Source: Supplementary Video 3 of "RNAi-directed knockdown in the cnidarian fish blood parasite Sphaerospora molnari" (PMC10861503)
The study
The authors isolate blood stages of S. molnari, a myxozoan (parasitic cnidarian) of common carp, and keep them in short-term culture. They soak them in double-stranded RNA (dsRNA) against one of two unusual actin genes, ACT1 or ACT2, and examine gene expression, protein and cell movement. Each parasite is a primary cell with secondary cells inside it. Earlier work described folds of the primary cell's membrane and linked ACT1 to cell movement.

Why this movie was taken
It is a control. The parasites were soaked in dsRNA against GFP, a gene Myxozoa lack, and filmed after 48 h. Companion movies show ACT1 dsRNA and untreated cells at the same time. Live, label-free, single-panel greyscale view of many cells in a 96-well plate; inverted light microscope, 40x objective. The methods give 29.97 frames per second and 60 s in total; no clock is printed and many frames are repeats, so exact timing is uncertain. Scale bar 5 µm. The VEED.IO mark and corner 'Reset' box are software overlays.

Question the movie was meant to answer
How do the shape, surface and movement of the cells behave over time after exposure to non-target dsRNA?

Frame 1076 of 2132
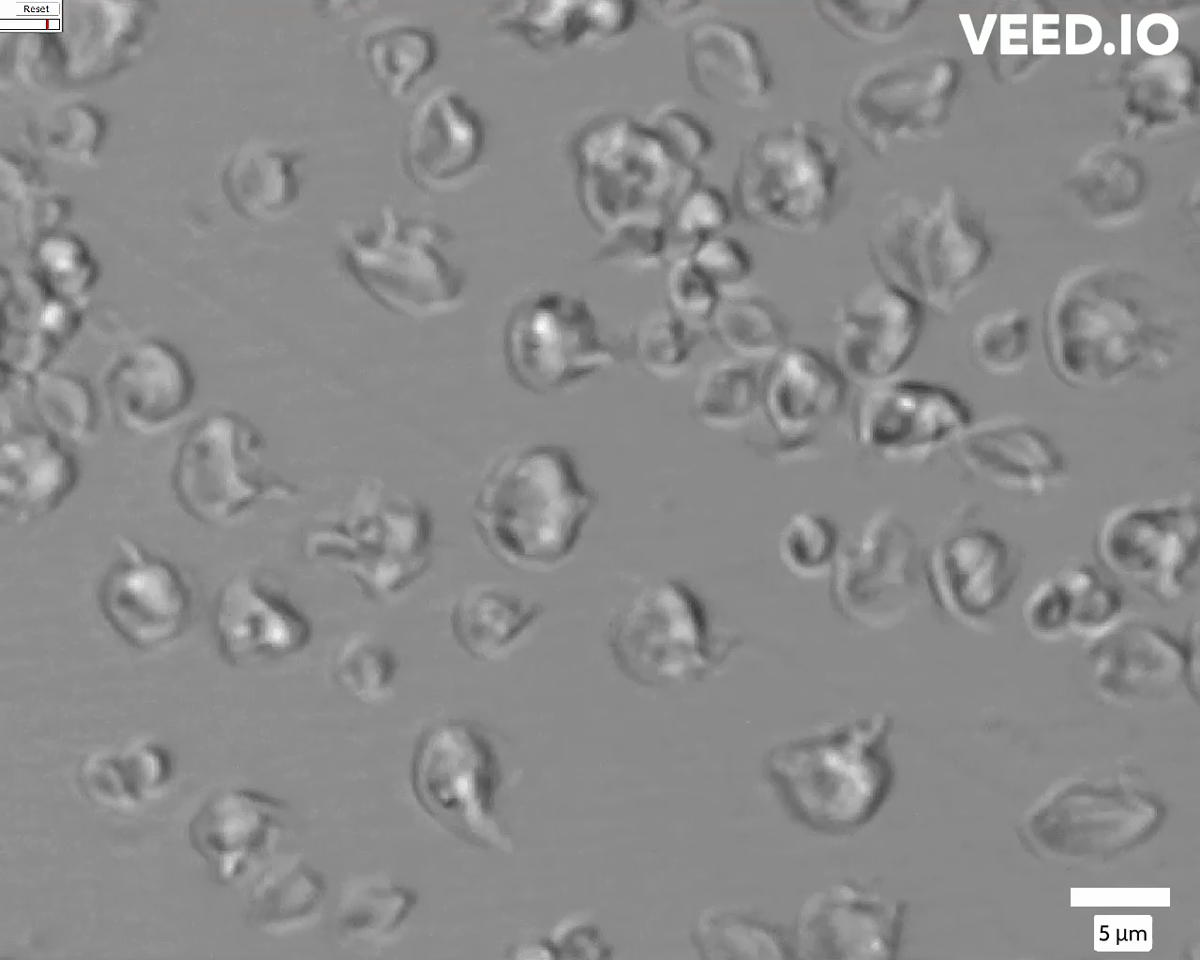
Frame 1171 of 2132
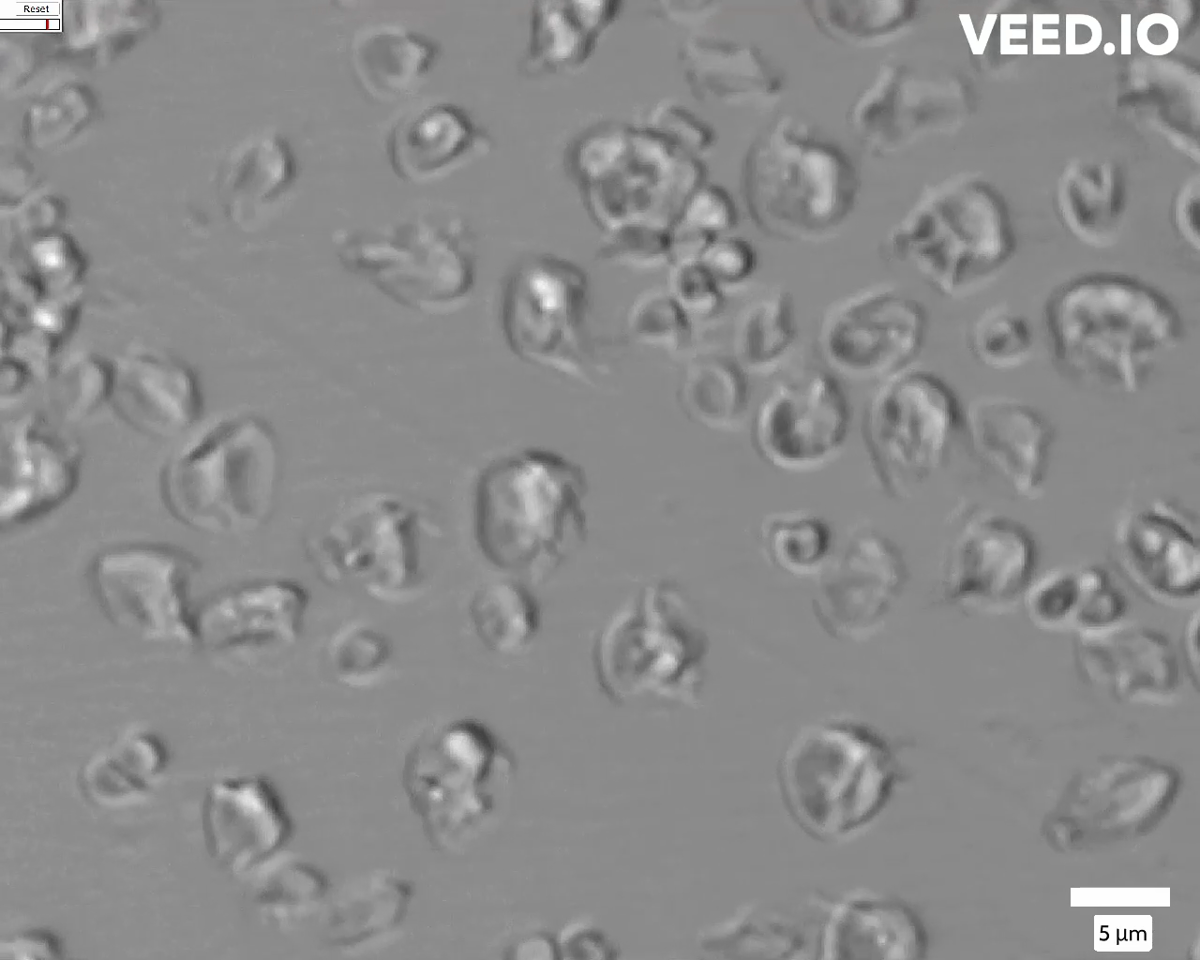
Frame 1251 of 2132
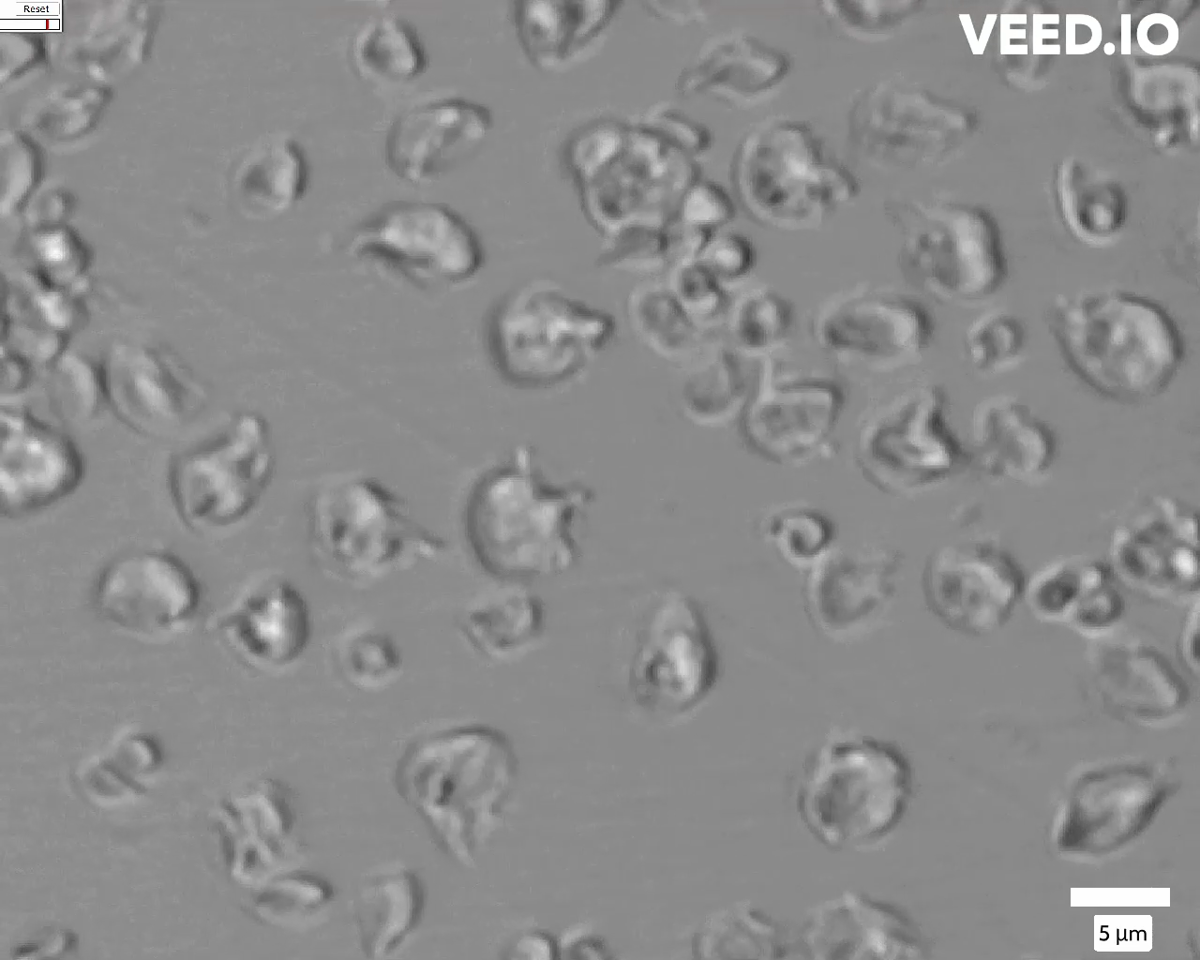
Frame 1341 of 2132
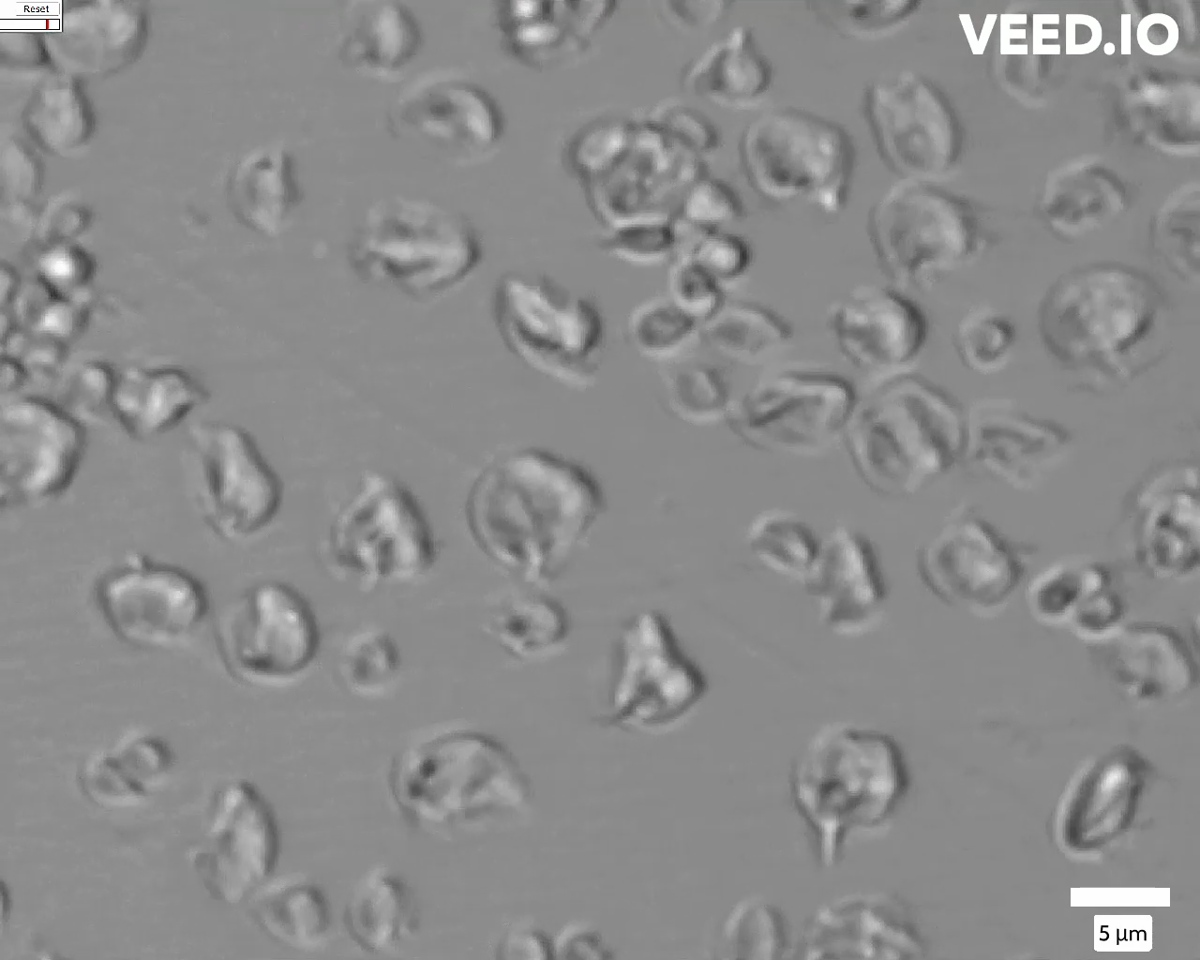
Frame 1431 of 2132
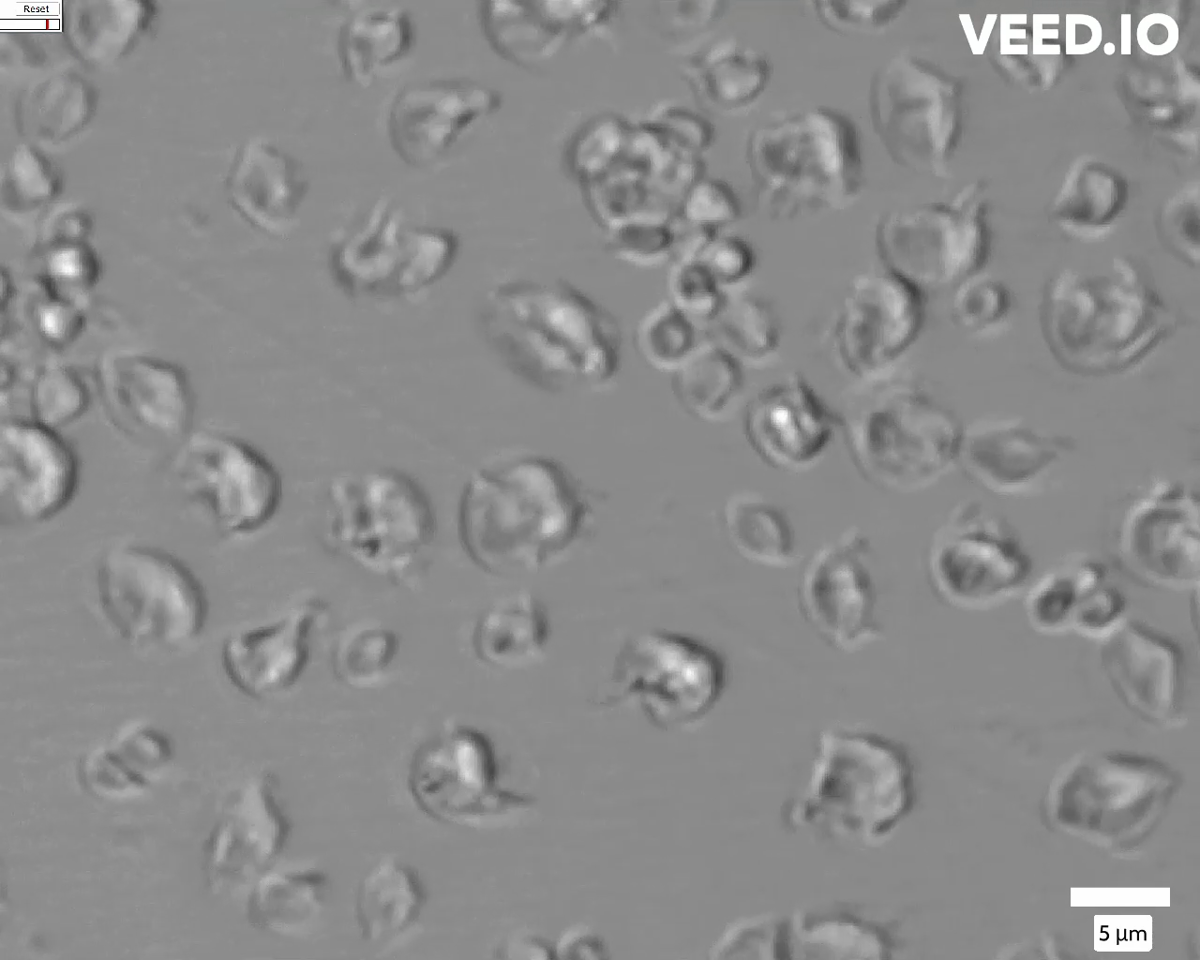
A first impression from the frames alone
One cell keeps its folding side for many seconds against a fixed internal landmark, then re-polarises to nearly the opposite end. The frames show the tail and skirt staying on one side while the internal spots stay on the domed side. Folds then appear on both flanks (about 1830-1881), and a new tail and comma-shaped body form at another end by 1941. Earlier work reported folds on all sides and no fixed leading edge. The inference is a transient polarity that lasts far longer than a single fold and can be reset. The spots make a simple roll less likely before the reset, but a quick turn between 1885 and 1941 is possible.

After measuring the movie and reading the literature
One tumbling parasite's folding side persists, then moves
In one cell of a fish-blood parasite, two internal spots show that the main fold stayed on one side of the cell for about 6 seconds in the frames that could be measured and was later found about 135 degrees round it, after a spell with folds at both places; the cause was not tested.

First, what counts against a strong claim. This is one change in one cell, with tails marked by hand in chosen frames. The test the first reader asked for, persistence against shuffled angles, was run only on cell outlines and did not support the claim: the target's best 14 s R is 0.51, against a shuffled median of 0.53, and its autocorrelation is zero by 8 s. Live actin, dish rotation and landmark tracking in other cells could not be done. None of 4 independent movies gave a landmark-based repeat, and two of them could not be tracked.

What is seen. S. molnari cells tumble by making and reabsorbing membrane folds. This cell has two internal spots. In 12 frames from 1565 to 1757 the tail lies +59 deg from the spot pair (R 0.96), tighter than in the lab frame (R 0.89), and tail and spots swing together. For these 6 s the main fold goes with the cell rather than with the light. In 7 frames from 1897 to 1941 the tail lies at -165 deg (R 0.99). The move is 177 deg in the lab but about 136 deg against the spots, because the pair turned about 40 deg.

The change is not a sudden reset. A second frill stands at the upper left by 1729-1737, is the outline tip at 1777-1825, and coexists with the old skirt until about 1890. So folding is not strictly one-sided before the change. The spots can be seen throughout 1845-1941 and end on the same side of the cell as they began, which argues against a half roll; but they are nearly central at 1857-1865, so a tilted turn is not excluded.

I favour handover between two fold sites. That the spots are fixed to the cortex, and that actin or a polarity state sets the site, is inference and untested.

The source passages and Figs 1 and 4 do not report it; Figs 2 and 3 were not opened. Earlier S. molnari work already says new folds emerge in another area (PMC5159882). In C. shasta the blebbing pole sometimes shifts side (PMC6843538). What is left as new is small: a landmark-based angle for folds in one cell.

Separate warning: this movie (GFP dsRNA, 48 h) is the same recording as Supplementary Video 6 (untreated, 24 h); 16 of 16 sampled frames match at r about 0.99. The scale bars differ by about 36%. Treatment, age and absolute size are not secure.

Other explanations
Overlapping, so they do not sum to one.
1. Chance clustering of independent folds (about 30%). Outline measures favour it; the tight landmark angle (R 0.96) speaks against it for 1565-1757, but in chosen frames.
2. Rigid or three-dimensional roll (about 12%). A half roll about the spot axis should leave the spots off-centre on the other side; at 1873-1941 they are on the original side. The near-central position at 1857-1865 means a tilted turn is not excluded.
3. Spots or secondary cells sliding inside the primary cell (about 15%). Co-rotation before the change argues against free sliding; no membrane marker.
4. Illumination (about 4% for the whole event). Outline tips have a horizontal bias (R2 0.27-0.30), but the tail follows the pair as the pair swings about 100 deg.
5. Circus movement, a fold wave sweeping the edge (about 10%). N frill then NW tail fits part of a sweep; no full circuit is seen and both sites coexist.

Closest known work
Nearest: PMC6843538 (opened), Ceratonova shasta. Polarized blebbing stages put blebs mainly on one pole and 'sometimes the blebbing pole was found to shift to another side of the parasite'; circus movement also described. Same: a one-sided protrusion pole that lasts and then moves in a myxozoan. Left as new: folds rather than blebs, S. molnari, and an angle measured against internal spots, in one cell.
PMC5159882 (opened), S. molnari: folds quickly reabsorbed while 'new folds emerge in another surface area'; no leading edge. This already covers relocation of folds; only the lasting side is not described in the passages read.
PMC3292617 (opened), Ceratomyxa puntazzi: stable F-actin polarity at one end with directed movement.
PMC4328143 (abstract only): stable-bleb polarity in zebrafish cells.

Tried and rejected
Automatic spot trackers failed before 1777, so hand positions on gridded frames were used. Registration of Video 6 without scaling gave r below 0.2; with scaling, 0.99. Outline persistence as proof for this cell: rejected, no better than shuffled. A claim of more than 20 s persistence: withdrawn, since spots were not tracked before 1565. 'No sign flip' in the spot offset: corrected, it is near zero at 1857-1865. Population runs failed for Videos 1 and 5.

